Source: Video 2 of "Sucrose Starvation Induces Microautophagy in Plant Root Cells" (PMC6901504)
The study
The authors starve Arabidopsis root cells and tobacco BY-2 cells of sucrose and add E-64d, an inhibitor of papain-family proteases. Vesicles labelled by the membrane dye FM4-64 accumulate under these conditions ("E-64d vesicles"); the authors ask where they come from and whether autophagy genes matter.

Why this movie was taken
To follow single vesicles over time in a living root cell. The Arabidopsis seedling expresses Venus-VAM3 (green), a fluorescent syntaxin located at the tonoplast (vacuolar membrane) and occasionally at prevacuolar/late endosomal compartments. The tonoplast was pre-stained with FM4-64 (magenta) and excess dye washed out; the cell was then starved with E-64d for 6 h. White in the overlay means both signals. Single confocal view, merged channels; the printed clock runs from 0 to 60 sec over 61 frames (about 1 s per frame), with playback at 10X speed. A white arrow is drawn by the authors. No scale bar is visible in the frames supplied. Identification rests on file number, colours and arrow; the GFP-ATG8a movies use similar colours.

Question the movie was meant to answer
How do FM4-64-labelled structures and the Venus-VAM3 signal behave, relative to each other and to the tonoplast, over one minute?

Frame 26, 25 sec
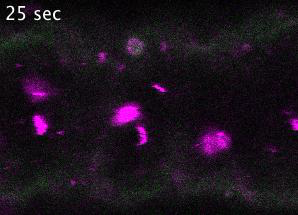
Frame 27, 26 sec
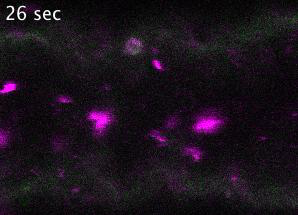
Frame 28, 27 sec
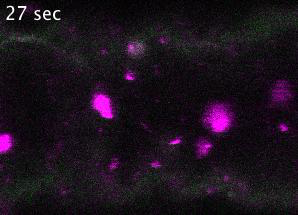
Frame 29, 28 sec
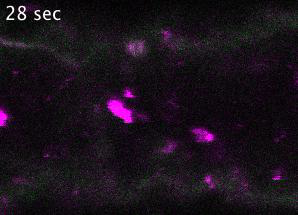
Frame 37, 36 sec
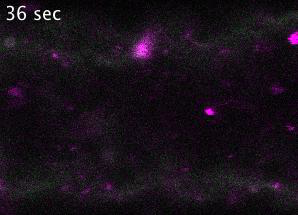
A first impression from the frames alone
A second double-labelled ring appears and flattens within seconds. Seen: a hazy VAM3 patch on the vacuole side at 29-30 sec nears the membrane, becomes a small ring with a dark centre at 32 sec, opens as an arch at 34 sec, and is indistinct by 36 sec. It resembles the arrowed sphere but lasts only seconds and leaves no obvious FM4-64 daughter. Inference: spheres may have more than one fate, with infoldings that reopen, vesicles that merge into the tonoplast, and others that shed a body. The inward-to-wall motion would fit a sphere or bulb retracting to the membrane, but movement through the plane could mimic all stages.

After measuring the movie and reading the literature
A brief membrane ring on the vacuole edge
Once in one cell, for about five seconds, a micrometre-sized ring of vacuole membrane appears, slides to the vacuole's edge as an arch and vanishes; an ordinary vacuolar bulb or fold passing through the focal plane would explain it, and one focal plane cannot show whether it reopened.

The decisive tests, z-stacks over time with a lumen dye and unstarved or drug-free time-lapses, cannot be run on these files, and the finding is one event in one cell.

The movie follows tonoplast carrying the syntaxin Venus-VAM3 (green) and the dye FM4-64 (magenta) in a starved, E-64d-treated root cell. The authors point to a body on the upper tonoplast that sheds a dye-only vesicle. On the lower tonoplast a second structure comes and goes, and it is real: 31-40 noise SDs above background for five frames, in both labels, with the highest ring score along that membrane.

A faint patch lies on the vacuole side at 29-30 s. At 31 s it sharpens to a bright cap on a tented membrane. At 32 s it is a ring about 0.7 um across with a dark centre, by 34 s an arch open toward the wall, and at 35 s a shorter arc about level with the tonoplast. At 36 s it is gone. The first reader's description holds, with two qualifications: a closed ring is supported in one frame, perhaps two, and the track from haze to ring is not proven.

The cause is untested. Green jumps from 2197 to 7272 in one frame and falls from 4534 to 368 in another; in the surrounding box it returns to baseline without visible spread. The simplest account is a small bulb or fold moving through a thin optical section. Several measurements cut the other way. Green declines steadily from 7912 to 4534 before the loss, the ring sinks in order while opening, and flanking tonoplast did not move with it. A reopening infolding would do the same, with label diffusing out of the section. One plane at one frame per second cannot separate them.

Clean repeats: 0 of 3 other time-lapses viewed, in sampled frames. In movie 3 rings persist through 5 s; movie 6 has one ring that blurs, returns and goes within about 12 s.

Figure 6 and the source passages read do not mention this event. Vacuolar bulbs are known: bright, mobile, tonoplast-continuous, sometimes open spheres, seen with GFP-VAM3 and in Arabidopsis roots. The crest, 3.2-3.7 times the flank, fits a bright class that others have tied to tag dimerisation, although an out-of-focus flank would inflate it and the size is below the quoted range. What is new is one timed sequence of a known kind of structure. That a budding infolding aborted is not excluded, but it rests on this single event.

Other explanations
(a) True reopening or retraction of an infolding into the tonoplast, about 30%. For: ordered ring, open arch, flatter arc level with the tonoplast; gradual green decline before loss; no FM4-64-only daughter seen. Against: the last 90% goes in one second without visible in-plane gain, which diffusion out of the section could hide, so not decisive. (b) Fusion of a free double-labelled vesicle with the tonoplast, about 7%. For: haze moves from lumen to membrane. Against: membrane flanks already join it at frame 32 (by eye), it opens on the wall side, and no label spread is seen. (c) Tonoplast draped over a moving cytoplasmic organelle, about 7% as a separate class; movie 6 shows tonoplast bulging around a GFP-ATG8a body. Against: crest brightness over 3-fold. (d) Noise, compression, bleaching or frame artefact, under 1%: two channels, five frames, large signal.

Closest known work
Nearest: PMC4411111 (opened, by passages): vacuolar bulbs, spherical, highly dynamic, continuous with the tonoplast or strands, multiple membrane layers, brighter than tonoplast; cites bulbs with GFP-VAM3/SYP22 in tobacco and a 3-fold-or-more class that others attribute to fluorescent-tag dimerisation. Same: marker, ring form, brightness, transience. Differs: stated size 1-10 um (here about 0.7 um rim diameter), no E-64d starvation, no seconds-scale ring-to-arch loss in the passages read. PMC1190192 (opened, by passages): spheres at least twice tonoplast brightness, moving but tethered, bulbs described as not entirely closed; tobacco cells under PEG. PMC2784467 (opened, by passages): bulbs in Arabidopsis roots with TIP fusions. PMC6901504 (source): starvation-induced invagination and release, not reopening. PMC8894768 (abstract opening only): microautophagy in maize aleurone. Left as new: one timed ring-to-arch sequence at 1 s resolution in a starved, E-64d-treated root cell; not a new structure.

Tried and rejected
Noise, frame splice, bleaching and global focus change were tested and rejected. In-plane signal conservation as proof of merging: the box sum falls, giving no support, but the test cannot exclude merging into membrane outside the section; its baseline also includes bleaching and the frame-39 spot. The ring detector on the arrowed body scores only about 6-25 in frames 1-46, a weak positive control; later high values are contaminated by the drawn arrow. Brief bright tonoplast spots at frames 11-12 and 39 lack a ring-to-arch series, but show that short-lived bright spots are not unique here. Edge fits in single frames are noisy. Red/green ratio varies 1.13-1.57 during the event without a clear trend, so no loss of VAM3 relative to dye is claimed.

